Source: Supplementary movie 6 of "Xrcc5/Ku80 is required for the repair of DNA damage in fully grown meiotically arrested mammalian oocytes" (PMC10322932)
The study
The authors delete Xrcc5, the gene for Ku80 (a component of the nonhomologous end-joining pathway), in mouse oocytes, induce DNA double-strand breaks with the topoisomerase II inhibitor etoposide, and examine DNA repair and meiotic maturation in fully grown oocytes.

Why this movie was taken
It is one of a series comparing in vitro maturation of wild-type and Xrcc5-cKO oocytes at different etoposide doses. This one shows Xrcc5-cKO oocytes given 10 µg/ml. Fully grown germinal vesicle (GV) stage oocytes were held in meiotic arrest with IBMX during a 3 h etoposide exposure, then released from arrest and filmed. The view is a single greyscale bright-field panel with several isolated oocytes; no fluorescent marker is shown. Images were taken every 5 min, and some frames in the file are repeats. No clock or scale bar is visible, and the total duration is not stated for this movie.

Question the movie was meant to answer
After release from arrest, does each oocyte's appearance change, in what way and when, and how much do the oocytes differ from one another?

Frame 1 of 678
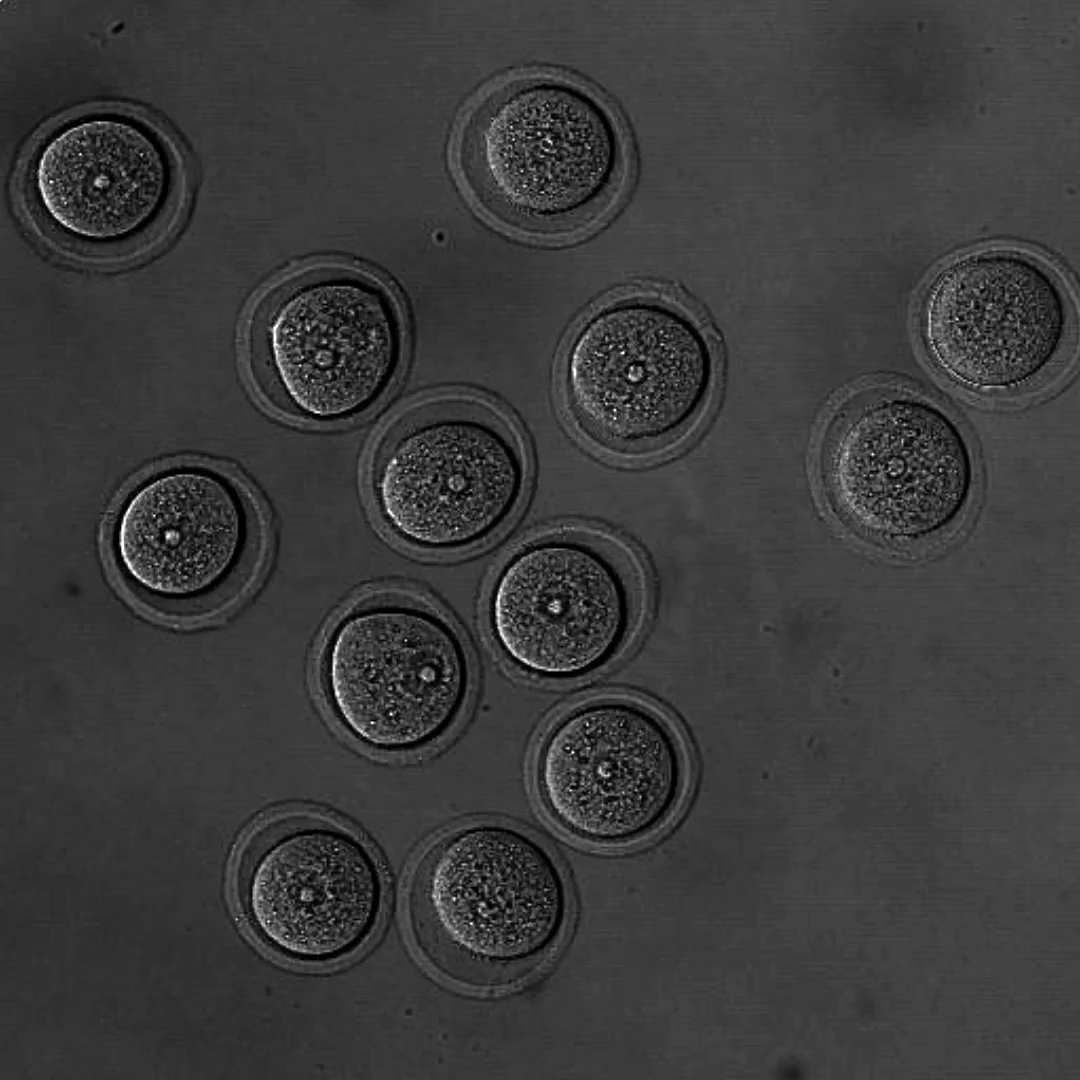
Thirteen fully grown mouse oocytes, each enclosed in its glycoprotein coat, the zona pellucida, are still at or close to prophase I arrest. Most show a round nucleolus inside the germinal vesicle, the large oocyte nucleus. It is usually near the cell centre, but in one oocyte it lies close to the cortex. In three oocytes the nucleolus is indistinct, which could mean it is out of focus rather than that the nucleus has broken down. No oocyte has a clear polar body in the space under the zona.

Normally, cAMP and PKA hold CDK1–cyclin B inactive, and IBMX maintains this by blocking cAMP breakdown. After washout, cAMP falls and CDK1 activates. In untreated mouse oocytes the germinal vesicle usually breaks down within about two hours, then a spindle forms, moves to the cortex, and a first polar body is extruded many hours later.

Etoposide traps topoisomerase II on cut DNA, leaving double-strand breaks. Ku80, with Ku70, would normally bind such ends for nonhomologous joining, and these oocytes lack it. The test is whether damage delays nuclear breakdown through the DNA damage checkpoint, which is known to be weak in oocytes, or blocks division later. Bright-field shows neither breaks nor repair, only these outcomes, and this movie alone cannot isolate Ku80's contribution.

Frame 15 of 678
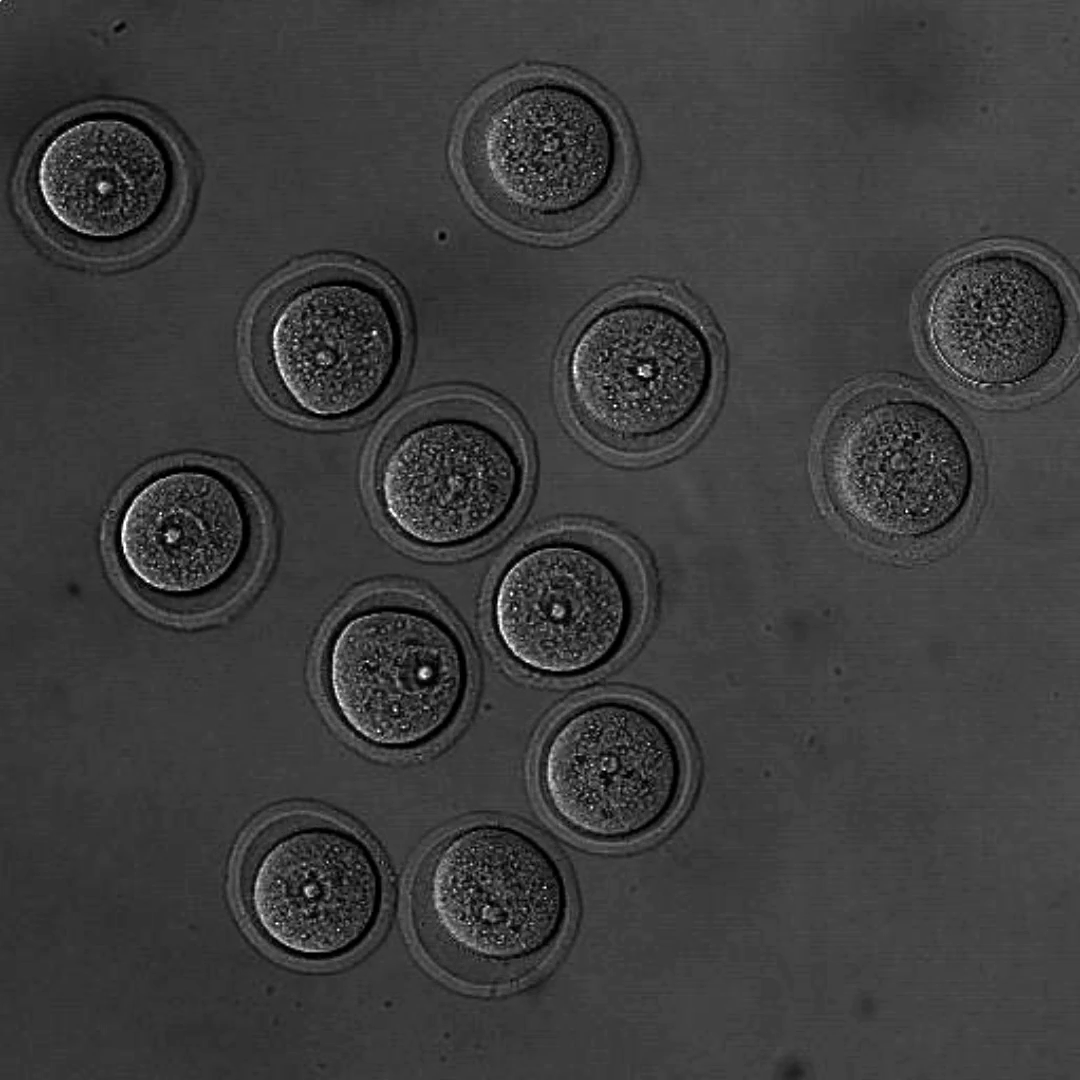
Most of the oocytes still have an intact germinal vesicle, so CDK1 activity has probably not yet reached the level that dismantles the nuclear envelope. Their nucleoli persist, and a curved nuclear boundary is now clearer around the nucleolus in several cells, including the one with the cortical nucleus. Small nucleolar shifts probably reflect movement of the nucleus or of the nucleolus inside it, perhaps with slight focus changes.

Two of the earlier indistinct nuclei now show a faint rounded nucleolus, which supports the focus explanation. The nucleolus has become fainter in one central oocyte; this could be the start of breakdown or defocus, and later frames must decide.

Each 5 min image is held for about four frames, so only about 20 min have passed. Untreated oocytes also keep their nucleus that long, so this is not evidence of a checkpoint delay. No polar body has appeared.

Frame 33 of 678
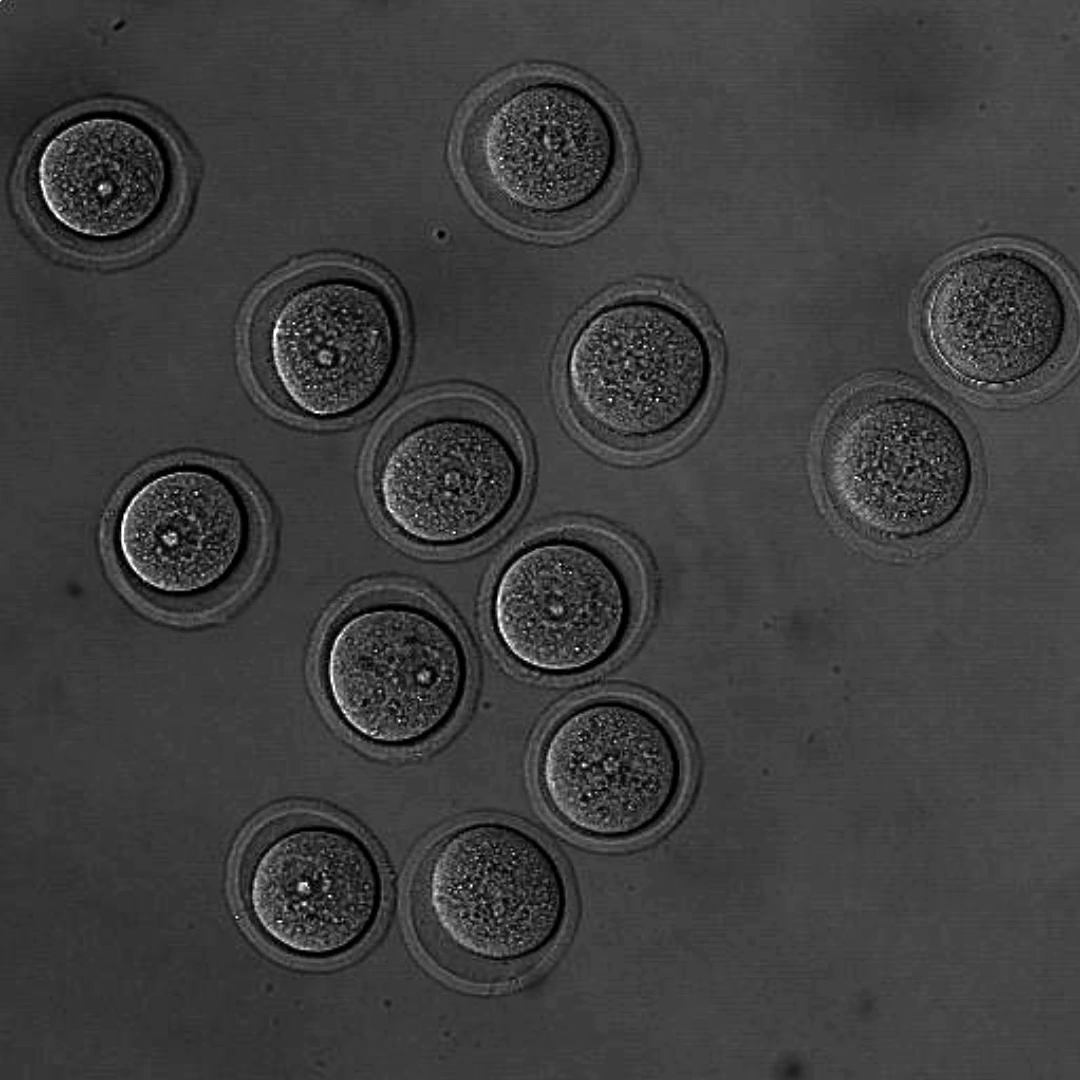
Germinal vesicle breakdown has probably begun in a minority of the oocytes, about 40 min after filming began, so etoposide damage without Ku80 does not hold every cell in prophase. The clearest case is the oocyte to the right of the central group: its sharp nucleolus faded and was gone within about 15 min, leaving evenly granular cytoplasm. The lowest oocyte and the lower of the touching pair at the far right also lost their nucleoli. The upper one of that pair was never sharply focused, and its state cannot be read with confidence. CDK1–cyclin B probably crossed its activation threshold in the cleared cells, dismantling the lamina and the nucleolus.

About eight others keep a nucleolus, including the one with the cortical nucleus, and another, just below the central group, is fading. The central oocyte I flagged earlier still has its nucleolus, so that dimming was defocus. This spread could reflect differences in damage, checkpoint signalling or ordinary variation in maturity. No polar body is visible.

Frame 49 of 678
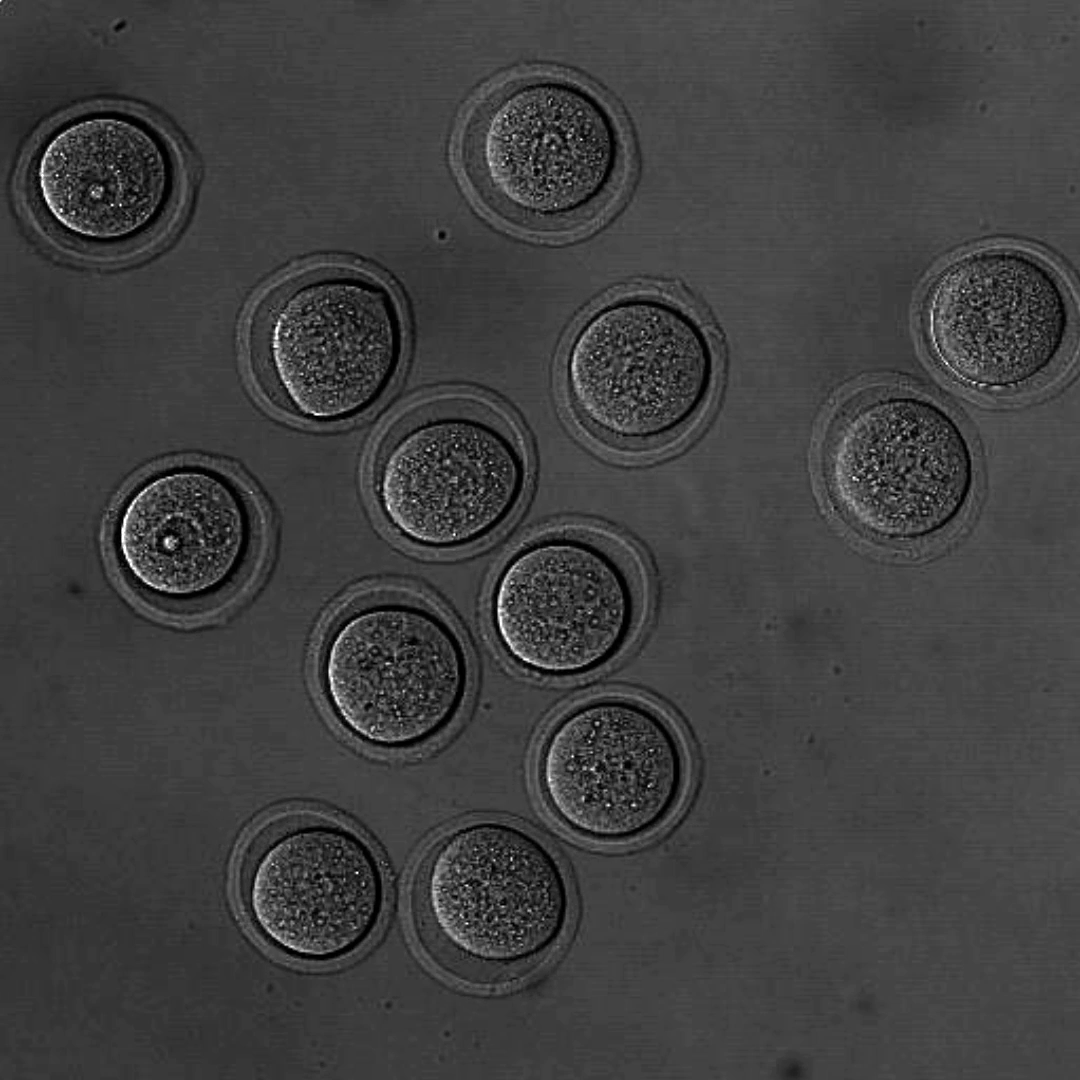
Germinal vesicle breakdown has now spread to most of the group within about 60 min of filming, so DNA damage in the absence of Ku80 is not holding these oocytes in prophase. Six more lost their nucleoli. The oocyte with the off-centre, near-cortical nucleus and its neighbour in the central group went first, vanishing between consecutive images 5 min apart. The lower-left cell followed, and two in the upper central group faded last; the cell below the central group, already fading, is now uniformly granular. Such abrupt, cell-by-cell loss fits switch-like CDK1 activation, in which positive feedback through Cdc25 and Wee1/Myt1 makes each oocyte commit quickly once past threshold.

Two oocytes at the left clearly keep a nucleolus, one with a curved nuclear boundary beside it; the top central cell, and probably the upper far-right cell, keep a faint one. An hour is within the normal range for breakdown, so these need not carry a stronger checkpoint signal. No polar body is visible, and bright-field does not resolve spindles here.

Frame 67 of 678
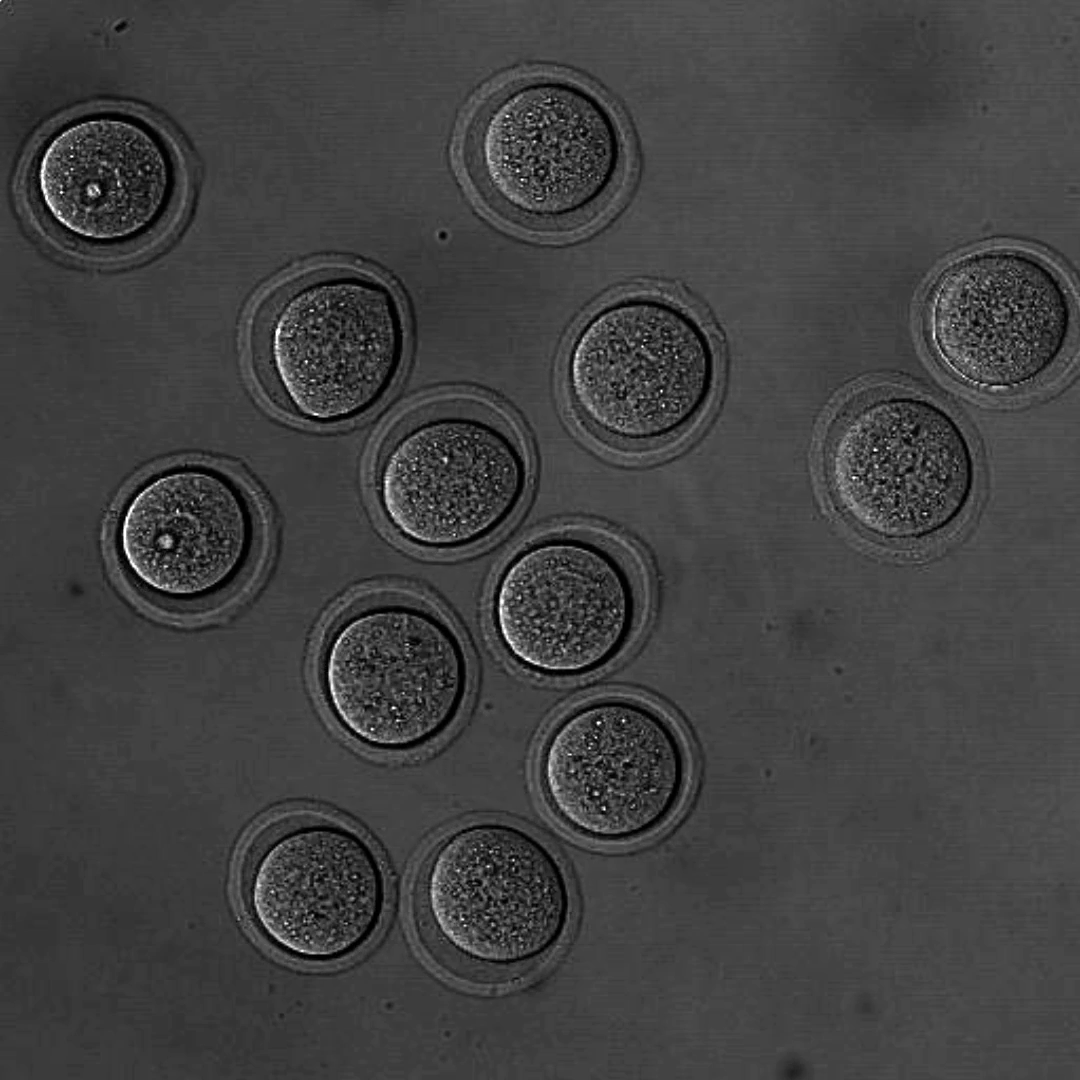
About 80 min into filming the oocytes have split into two states: ten of the thirteen appear to have resumed meiosis, while two at the left clearly still hold prophase and the upper far-right cell probably does. Only the top central oocyte changed state. Its faint nucleolus gave way to evenly granular cytoplasm, so it has probably completed germinal vesicle breakdown, though its poor contrast makes the exact time uncertain.

The two left-hand holdouts keep sharp nucleoli, and the lower one still shows a curved nuclear boundary. Their nucleoli shift only slightly, so the nuclei are probably intact, with CDK1 still below threshold. The far-right cell shows only a faint rounded body near its centre. Persistent checkpoint signalling to Cdc25 could cause the wait, but so could incomplete maturation competence or ordinary variation.

In the other ten, condensed chromosomes are probably being gathered into a meiosis I spindle, which this contrast does not show clearly. No polar body has appeared, and none is due: this interval adds only about 20 min, and meiosis I normally takes many hours.

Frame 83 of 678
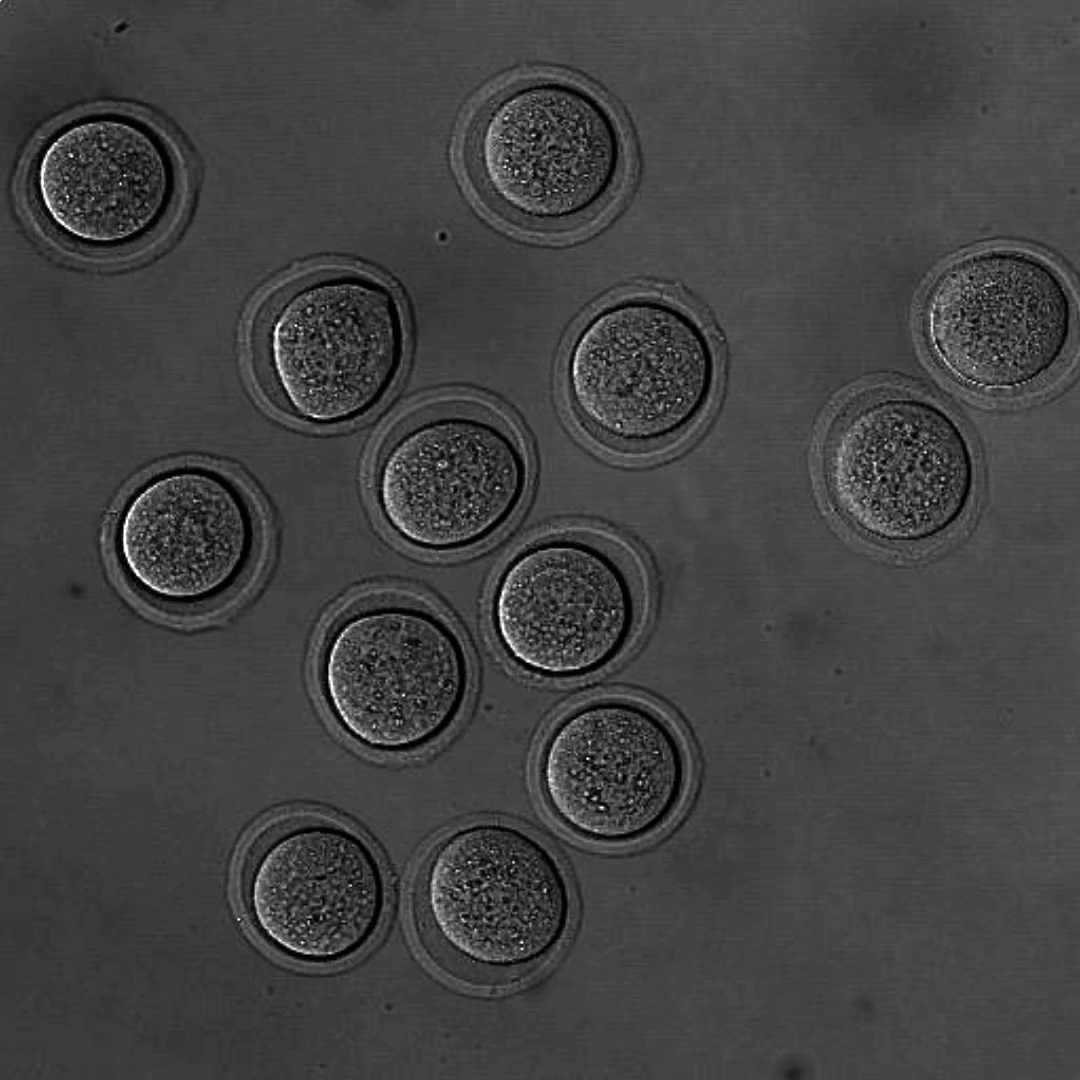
The last holdouts have now probably broken down their germinal vesicles, about 100 min into filming, so all thirteen oocytes appear to have resumed meiosis despite etoposide and the loss of Ku80. Both left-hand nucleoli disappeared in the same 5 min step; the upper one had dimmed just before, and the lower one's curved nuclear boundary went too. The faint nucleolus in the upper far-right cell is also lost by the end. Neighbouring cells stayed equally sharp, which argues against defocus.

This rules out a lasting prophase block in these cells and makes incomplete maturation competence unlikely. A slower approach to the CDK1 threshold fits better. A temporary checkpoint brake on Cdc25 is possible, but an untreated Ku80-deficient oocyte filmed in the same study still has its nucleolus at this time, so ordinary variation is enough to explain it.

A faint arc inside one central oocyte could be organelles gathering around a forming spindle, but no spindle is resolved. No polar body has appeared, so any effect of unrepaired breaks on chromosome segregation remains to be seen.

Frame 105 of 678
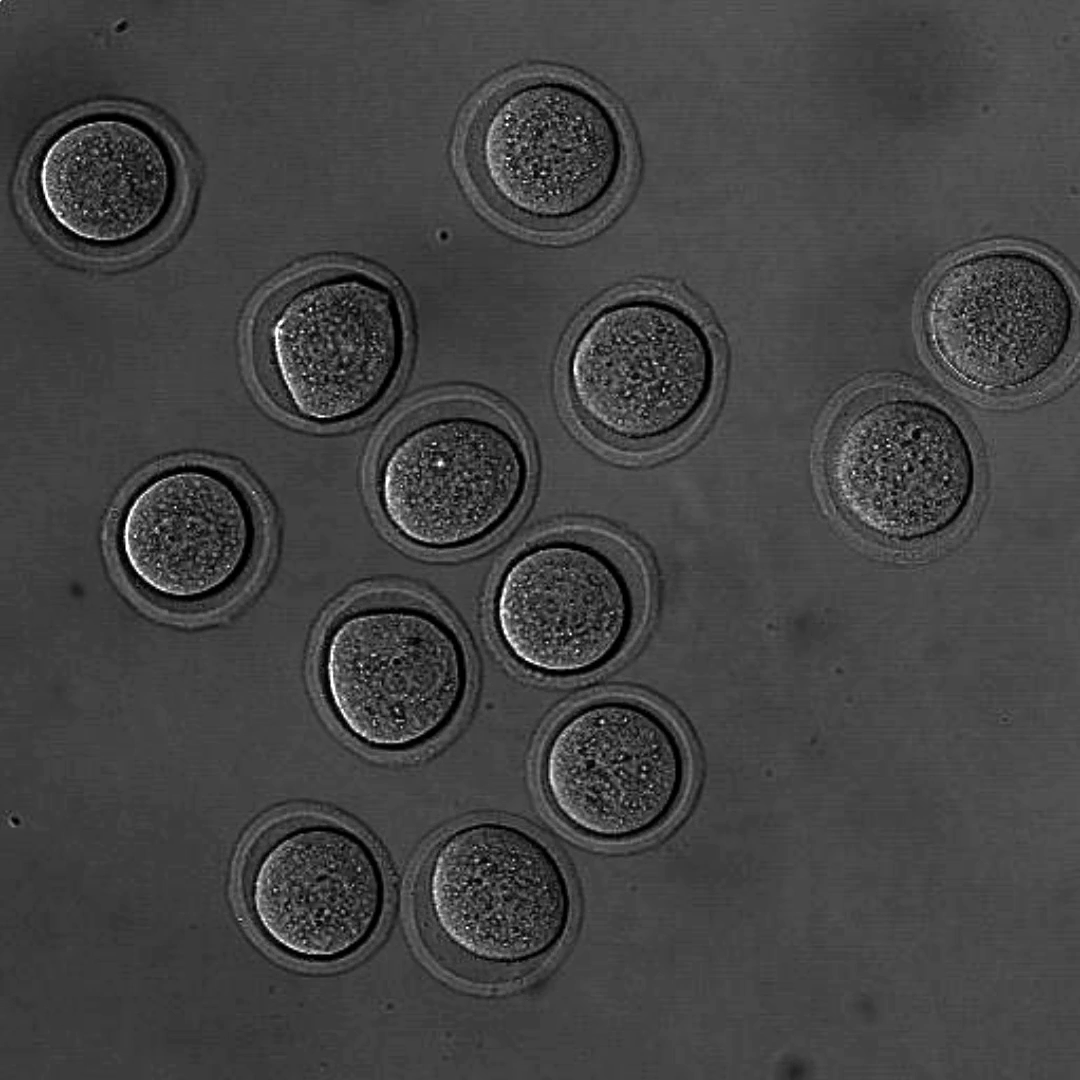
The oocytes are probably in prometaphase of meiosis I: every nucleus stays broken down, and no cell has begun dividing. No nucleolus has reappeared, so the loss in the last cells was real breakdown, and CDK1 activity has probably stayed high enough to prevent a return to prophase.

Faint rings of granules around the cell centre come and go in several oocytes, including the flattened cell and, by the end, the one at the lower centre. In mouse oocytes, mitochondria and endoplasmic reticulum are known to gather around the meiosis I spindle (PMC6959240), which could explain these rings, but they are too weak to show a spindle or its migration.

The lower-central oocyte has also flattened slightly on its upper side, perhaps because its cortex is softening, as is known for meiosis I. No polar body has appeared, but only about 25 min have been added, bringing filming to about 2 h, so none is due yet.

